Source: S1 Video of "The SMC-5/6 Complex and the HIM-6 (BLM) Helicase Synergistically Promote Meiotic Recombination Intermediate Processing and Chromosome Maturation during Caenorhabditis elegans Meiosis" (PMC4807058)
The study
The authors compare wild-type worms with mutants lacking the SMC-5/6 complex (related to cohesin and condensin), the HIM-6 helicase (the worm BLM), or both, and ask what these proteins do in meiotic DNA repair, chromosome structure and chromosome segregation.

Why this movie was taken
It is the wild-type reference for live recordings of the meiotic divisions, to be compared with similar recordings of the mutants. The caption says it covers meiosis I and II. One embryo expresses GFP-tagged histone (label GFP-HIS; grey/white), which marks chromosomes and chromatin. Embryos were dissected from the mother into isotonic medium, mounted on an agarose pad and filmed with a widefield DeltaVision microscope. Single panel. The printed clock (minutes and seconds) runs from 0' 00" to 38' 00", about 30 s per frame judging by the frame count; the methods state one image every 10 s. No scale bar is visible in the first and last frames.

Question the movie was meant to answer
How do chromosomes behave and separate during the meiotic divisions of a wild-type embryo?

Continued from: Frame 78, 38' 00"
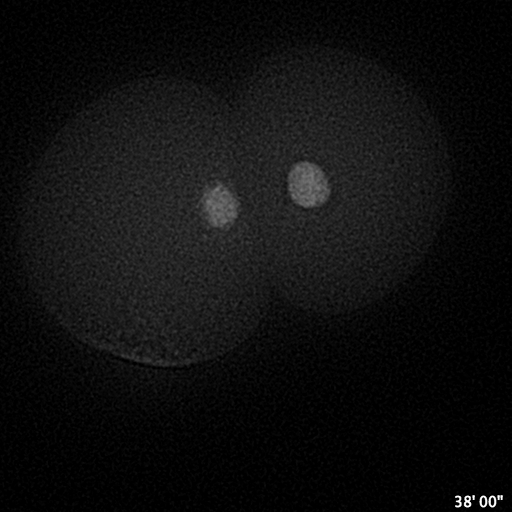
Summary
A *C. elegans* egg halves its maternal genome twice, discarding one set each time, then combines what remains with the sperm's. It begins with six GFP-histone bodies, the expected bivalents, beside the cortex (0' 00"). These align, and homologs separate by 3' 30"–4' 30". The outer set stays at the cortex, while the inner set disperses (9' 30") and realigns obliquely (14' 30"). The array then turns to face the cortex as sisters separate (15' 00"–16' 00"). Separase cutting cohesin in two steps is the known mechanism, but neither is labelled here.

The retained set decondenses into a round pronucleus by 22' 30"–24' 00" and meets the presumed sperm pronucleus at 27' 00"–28' 30". Dynein and microtubules probably drive this migration and the centration that follows (about 28' 30"–32' 00"). Both genomes condense, and the nuclear histone pool disperses between 32' 00" and 33' 00". A metaphase plate forms by 34' 30", and sisters separate by 35' 00". A furrow is visible by 36' 30", and two nuclei have re-formed by 38' 00", in a larger presumptive AB half and a smaller presumptive P1 half.

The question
In this wild-type embryo, chromosomes condense, align and separate as two compact sets, twice, without a visible bridge or laggard. The movie answers this clearly for overall chromosome behaviour: bivalents at 0' 00", homolog separation at 3' 00"–6' 00", five or six retained bodies at 10' 30", meiosis II alignment at 14' 30" and sister separation at 15' 30"–19' 30". The gaps between separating meiotic sets carry no more GFP-histone than the cytoplasm. In the companion recording of the *smc-5; him-6* double mutant, the same marker shows a chromatin strand joining the first two sets, so coarse bridges can be detected this way.

It answers only partly whether separation is complete. Ultrafine links would escape GFP-histone, individual chromosomes cannot be counted within anaphase sets, defocus intervenes, and polar body closure is unlabelled. One embryo also cannot give an error rate or show what SMC-5/6 and HIM-6 do.

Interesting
1. The maternal pronucleus more than doubles its speed after 26' 00". It may have been captured by sperm-aster microtubules; in other *C. elegans* embryos, a fast phase driven by pull from the male asters follows a slow one (PMC5838244). Confidence is moderate, because the opposite cortex barely shifts but depth is unknown. Filming GFP-tubulin with histone in 3D, with acute dynein inhibition, would test this.

2. Maternal chromatin clumps by 28' 30", when sperm chromatin is still granular; sperm threads are clear by 29' 00". The parental genomes may condense asynchronously, perhaps because their chromatin is packaged differently. Confidence is low, because focus differs between lobes. Differently tagged parental histones, measured in full z-stacks across many embryos, would test it.

3. Spindle alignment may finish late. The joined pronuclei swing onto the egg's long axis by 29' 30" and back by 30' 00", without visible progress toward lying across it; the first mitotic plate then turns by roughly 50° during 33' 30"–35' 00". In dynactin mutants with defective pronuclear rotation, orientation recovers during prometaphase (PMC5552355), so late turning may be a backup; dissection and mounting could also alter egg shape. I am fairly confident of the plate's turn, less of the earlier swing, which may be tilt, and not of the cause. Labelled centrosomes would test it, comparing mounting conditions and partial depletion of the cortical dynein anchors GPR-1/2.

